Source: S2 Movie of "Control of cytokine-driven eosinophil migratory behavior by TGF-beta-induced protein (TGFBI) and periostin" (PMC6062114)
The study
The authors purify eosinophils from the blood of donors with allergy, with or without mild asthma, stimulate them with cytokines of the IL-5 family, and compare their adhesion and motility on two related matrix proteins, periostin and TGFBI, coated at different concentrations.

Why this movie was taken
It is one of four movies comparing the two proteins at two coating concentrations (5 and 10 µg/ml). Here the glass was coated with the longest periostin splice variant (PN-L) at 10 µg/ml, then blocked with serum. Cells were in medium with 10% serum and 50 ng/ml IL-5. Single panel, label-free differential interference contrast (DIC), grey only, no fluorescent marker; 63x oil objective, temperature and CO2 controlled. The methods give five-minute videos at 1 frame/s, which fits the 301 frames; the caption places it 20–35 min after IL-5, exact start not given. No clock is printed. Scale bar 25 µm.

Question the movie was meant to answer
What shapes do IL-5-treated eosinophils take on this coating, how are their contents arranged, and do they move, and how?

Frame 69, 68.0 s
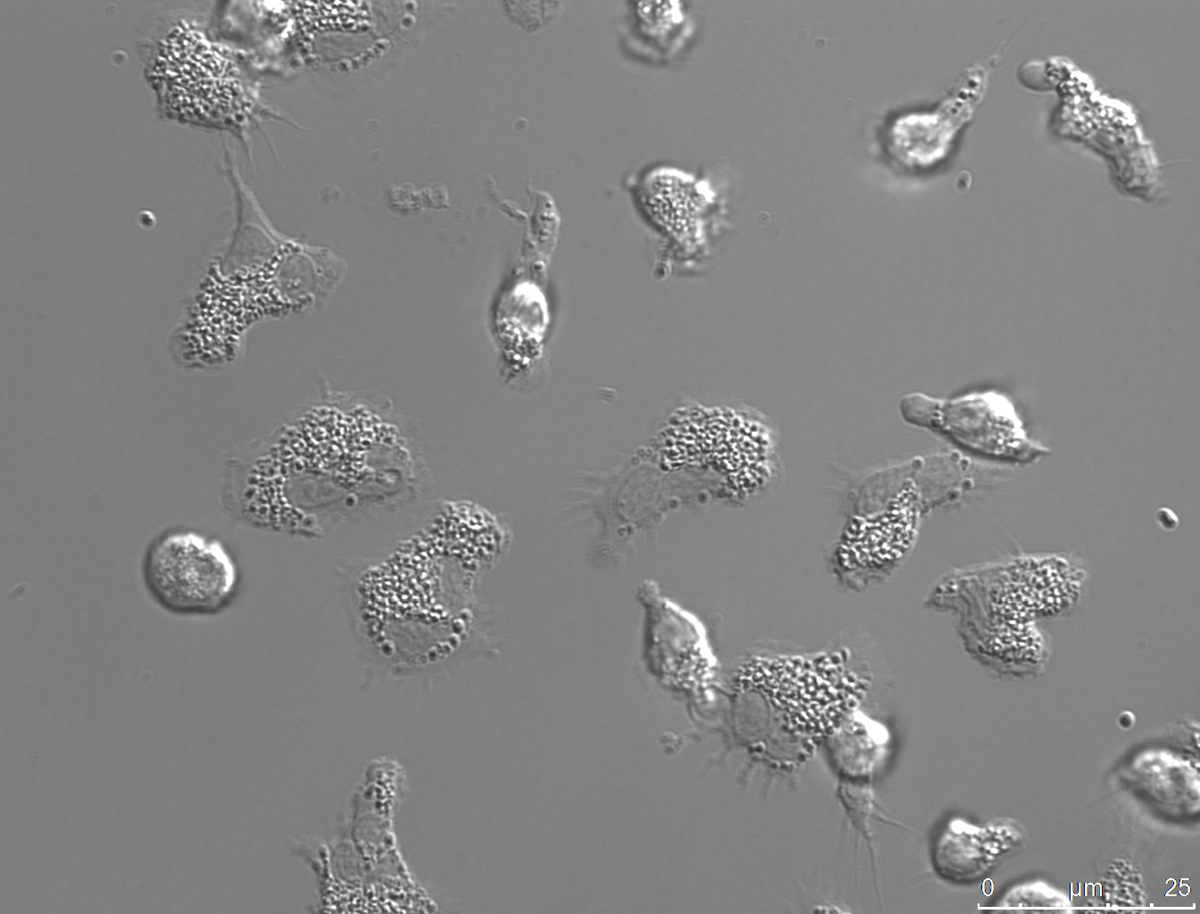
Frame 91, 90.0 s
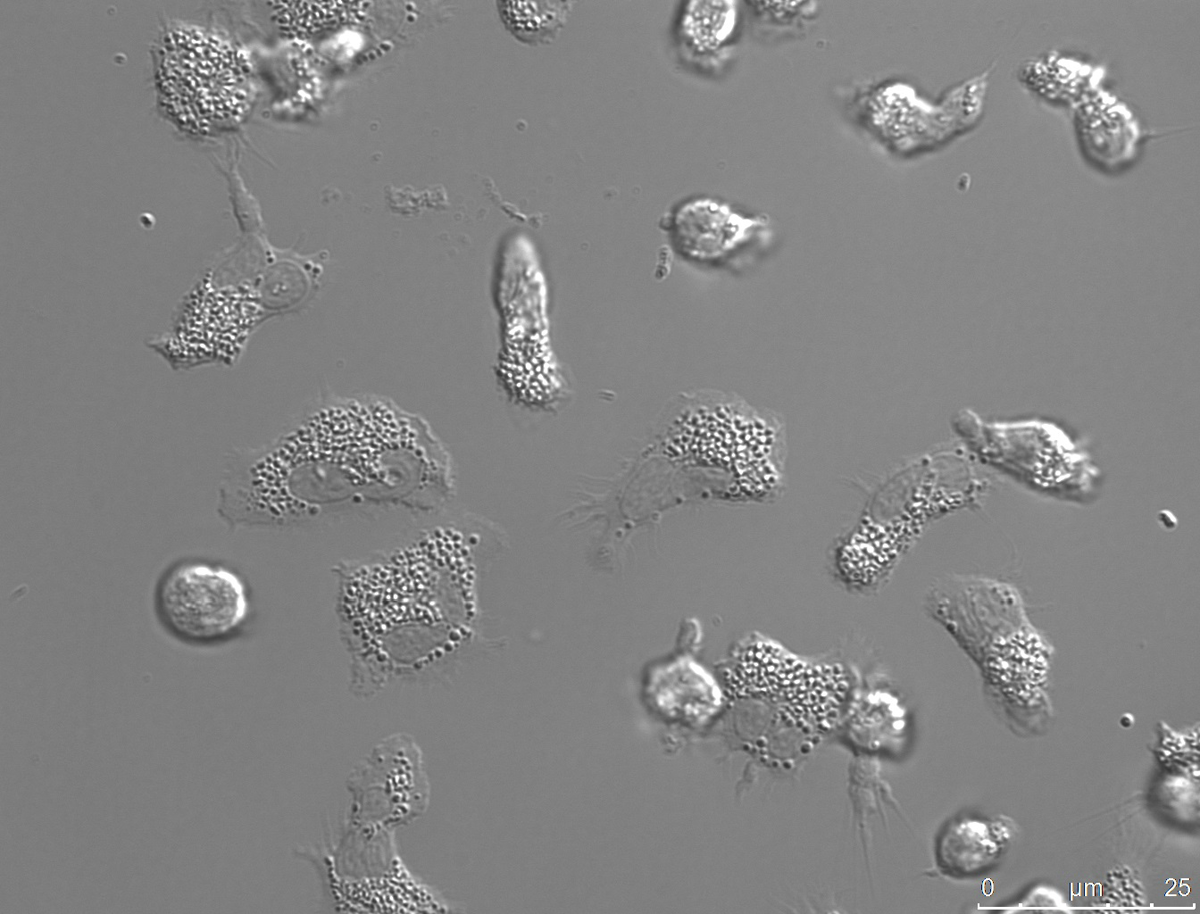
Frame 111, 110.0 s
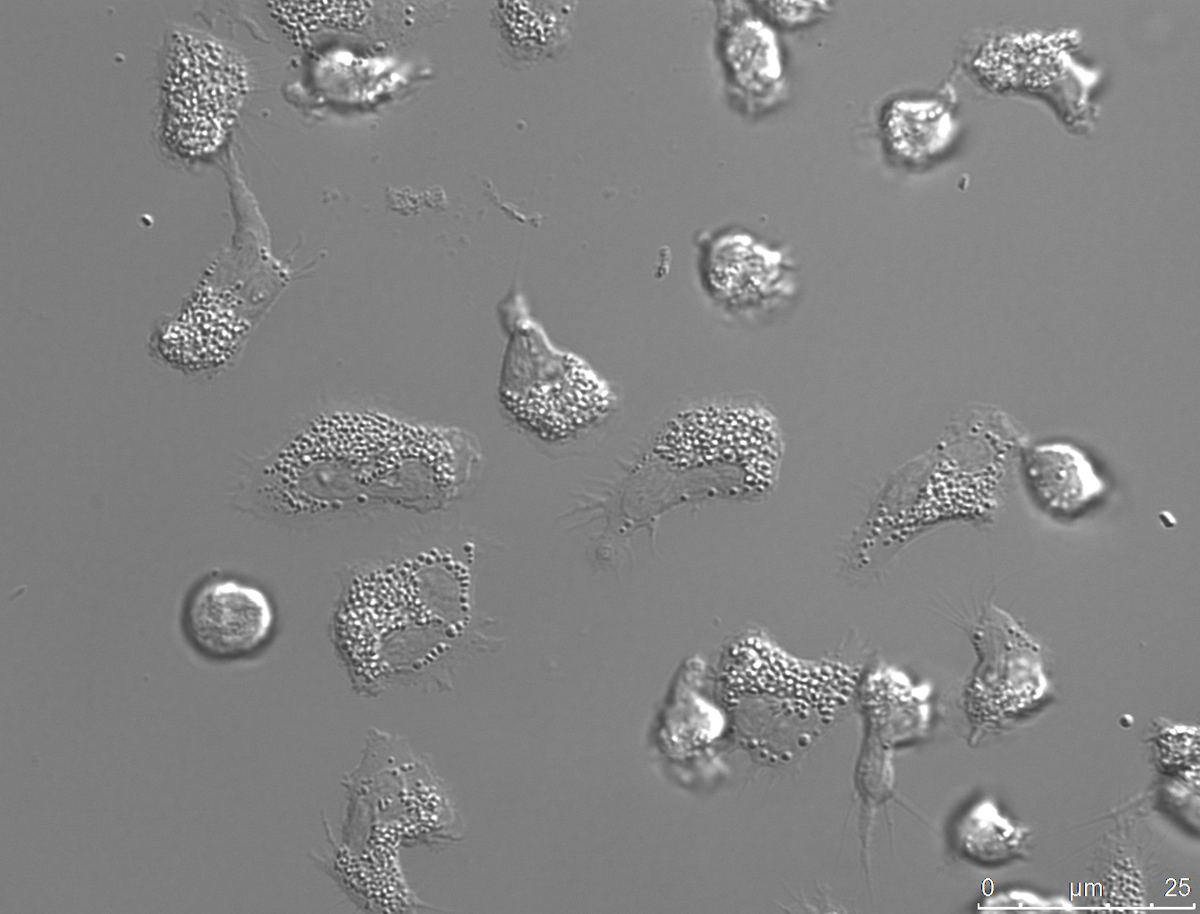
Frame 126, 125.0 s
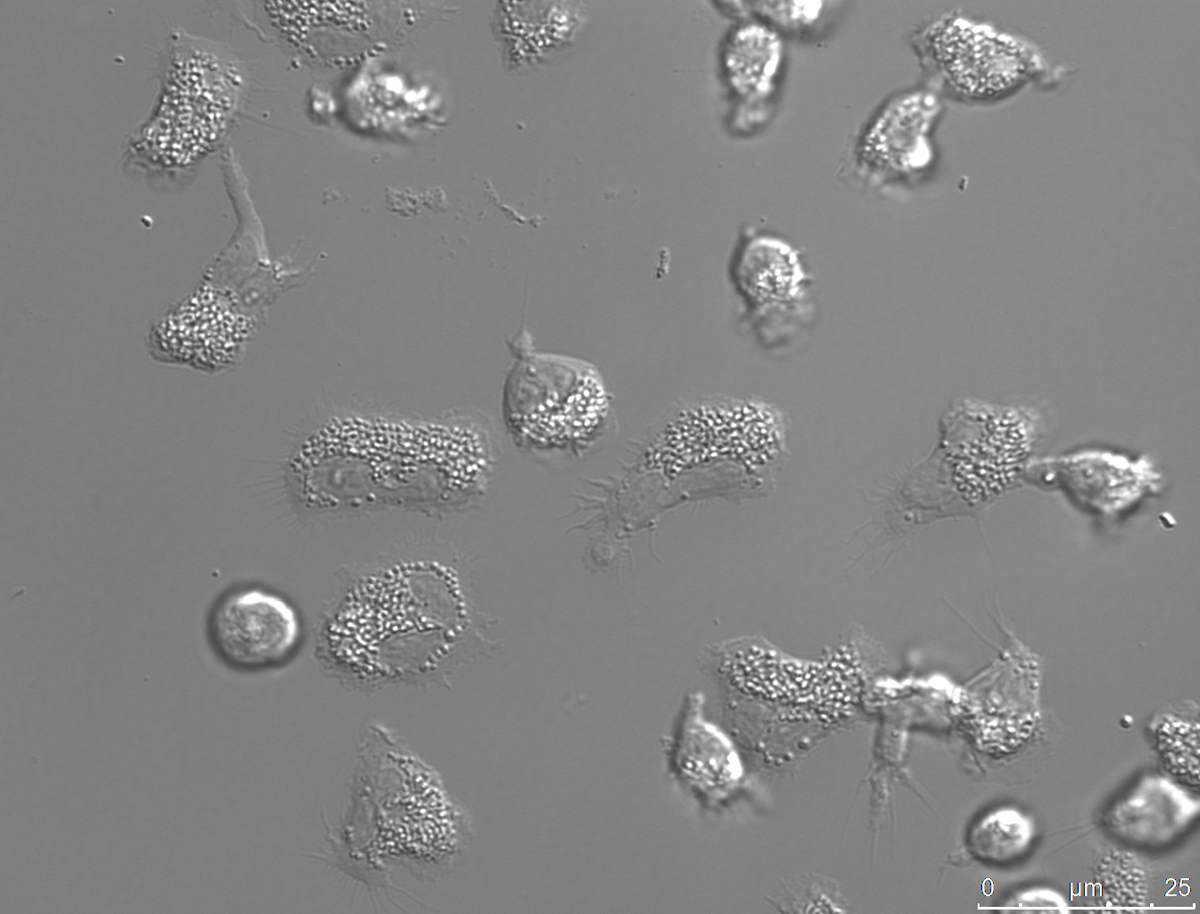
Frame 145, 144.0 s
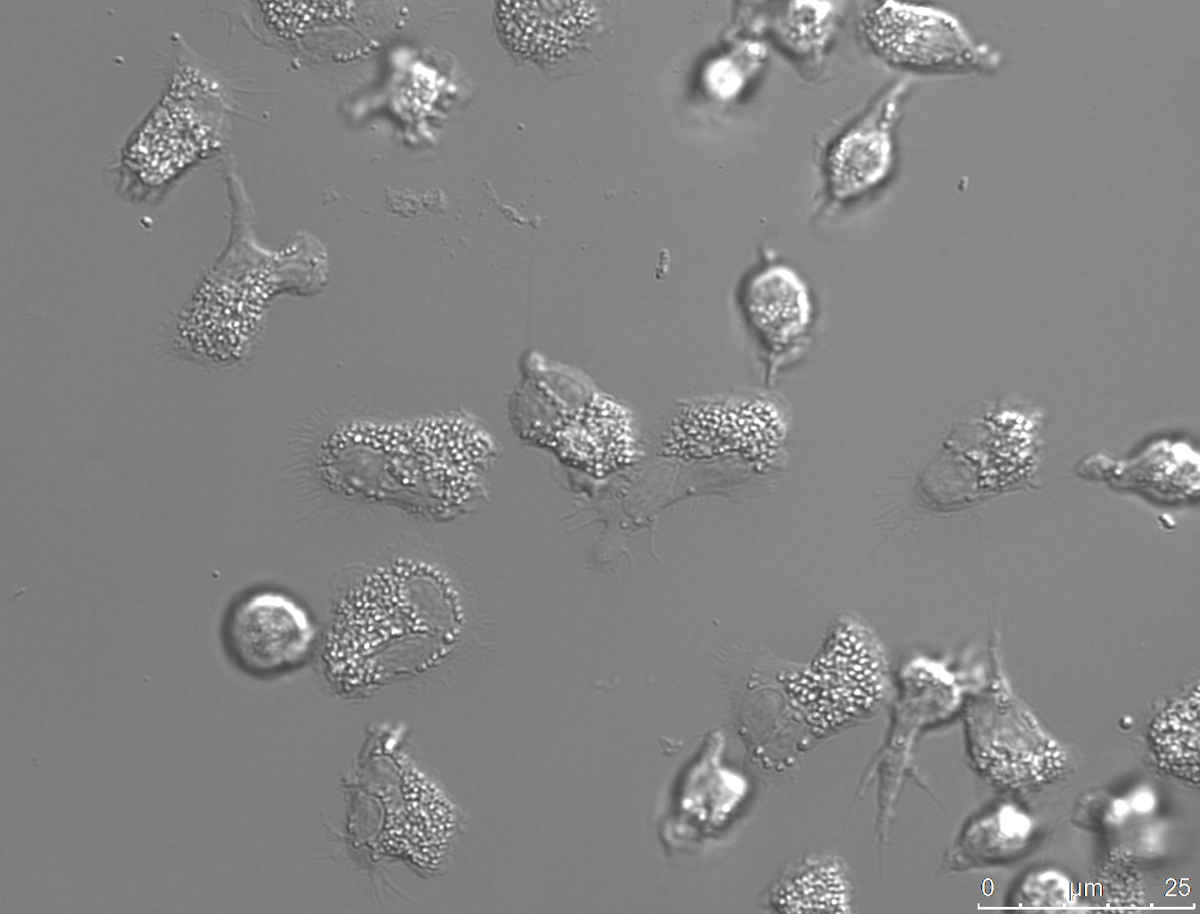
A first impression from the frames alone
A crawling cell may reverse its neighbour's polarity through a membrane link, toward the pull. Seen: from about 77 s the rear knob of the knobbed cell lies on the upper end of the spread cell, whose granules then lead at the opposite, lower end. By 102-111 s, with the link in place, the spread cell extends a clear sheet at the linked end. By 120 s its granules have moved there and the old front is a sparse tail with retraction fibres. The link stretches at 125-128 s and is broken by 137 s, but the new polarity lasts through later frames. The notes treated the reversal and the snapped link as separate events. Established: in several collectively moving tissues, cells pulled at one side protrude away from the pull, and contact often suppresses protrusion. Inference: here contact or tension may attract the front, a follow-the-leader response that could spread direction between eosinophils. This is one event, so spontaneous reversal or passive stretching remains possible.

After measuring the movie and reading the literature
Eosinophil reversal beside a neighbour, probably not pulled
A flattened eosinophil swapped its front and rear while joined to a crawling neighbour, but the swap began before the join was visibly stretched, and two other flattened cells in the same movie swapped with nothing touching the end that became their new front.

The test the claim needs, reversal rate and direction in joined versus free cells, could not be run with useful numbers, and force was not measured. What follows is one event plus a small by-eye comparison.

A spread eosinophil (R) does exchange front and rear while joined to a compact cell (K). Granules packed at R's lower-left end spread along the cell and gather at the upper right, and the old front is left as a bare tail with retraction fibres. Mean granule position is lowest near f73, has risen by f82 and climbs after f94; the distal fraction goes from 0.24 at f73 to 0.68 at f112. Drift is small and corrected.

The order of events does not fit pulling. K had been pressed on this end since about f37-43, some 55 s before any sheet, while R kept its front at the other end. Granules re-enter the distal corner at about f79-84, and the first small ruffle, by f88-92, is at the lower corner rather than at the knob. The broad sheet appears at f98-100 just where the knob is flattening, so ownership of that membrane is unclear. The link narrows visibly only at f118-134, then parts. For the claim, sheet and main granule shift do follow contact, and R's travel, 41-54 degrees above horizontal, roughly agrees with K's.

Of three spread-cell reversals measured in this movie, two have nothing touching the new front as it forms. Cell S repeats R's sequence between f50 and f125, its upper granule fraction rising from 0.01 to 0.57. Cell T grows a right-hand sheet by f78, long before a neighbour arrives there, and its granules follow. Both controls have limits: S's lower end is cropped until about f105, and T had touched a round cell on its old-front side until about f40. All three turn within about f50-140, so a shared cue is possible.

Among seven other joined cells that could be scored across the movies, five front away from the link and two towards it.

The paper describes shapes, shape conversion and migration, not reversals or links, and none of its three figures shows one. Contact following is established in Dictyostelium; in neutrophil-like cells, raised tension limits actin assembly, or activates Rho but not Rac. I infer an ordinary reversal beside a neighbour (about 65%); contact bias is possible (about 18%), pull unlikely (about 5%).

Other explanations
1. Contact with K, without pull, biases where R's new front forms, about 18%. For: same site, K departing, sheet after contact; U and Q face neighbours. Against: about 55 s of contact without change; first ruffle at the lower corner; 5 of 7 other linked cells front away.
2. Pull attracts the front (the stated claim), about 5%. For: link present, directions roughly agree. Against: visible stretching (f118-134) follows the sheet (f98-100) and the first granule return (about f79); 5 of 7 others front away. Force was never measured, and tension without visible narrowing cannot be excluded.
3. Passive dragging of contents by K, about 3%. Against: ruffling sheet, granules entering a corner away from the knob, travel continuing after the link broke.
4. The sheet is partly K's flattening knob or membrane left by K, about 4%. For: it appears where the knob flattens (f96-104). Against: a fringe of R is already there and the sheet then ruffles as R's front. Unlabelled DIC cannot settle it.
5. Another cue: the second fibre to the lower neighbour (present from about f43, straighter from about f98), a diffusible signal, or a field-wide change, since R, S and T all reverse within about f50-140; about 5%.

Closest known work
Nearest: PMC7213982 (opened), Dictyostelium contact following locomotion: in half of collisions contact lasts over 300 s, and in almost 60% of those the cells follow. Same: a cell heading after a neighbour's rear. Differs: sustained following, many collisions, and reduced in an adhesion mutant. What would be new is only the cell type and one reversal, cause untested.
PMC4900667 (opened in part): in neutrophils higher membrane tension limits actin assembly; runs against pull-attracts-front, but not a local cell-cell tether.
PMC13279283 (opened in part): in HL-60 cells aspiration and osmotic stretch activate Rho, not Rac; contraction can trigger Rac distally. Also against pull directly starting a front.
Abstracts only: PMC7877599 directional memory of amoeboid cells; PMC3367809 follow-the-leader chain model; PMC4552721 contact inhibition of locomotion.
No eosinophil contact-induced reversal surfaced in the searches.

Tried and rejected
Not runnable: linked versus unlinked reversal rates (few pairs, unblinded by-eye scoring, cells leaving the field, ambiguous links in DIC); tension or actin/myosin readout (none in the movie). First granule kymograph was contaminated by K and was replaced by a strip excluding K's region. First drift check used wrong debris positions (correlation about 0.2) and was redone. Splices or repeated frames: none.

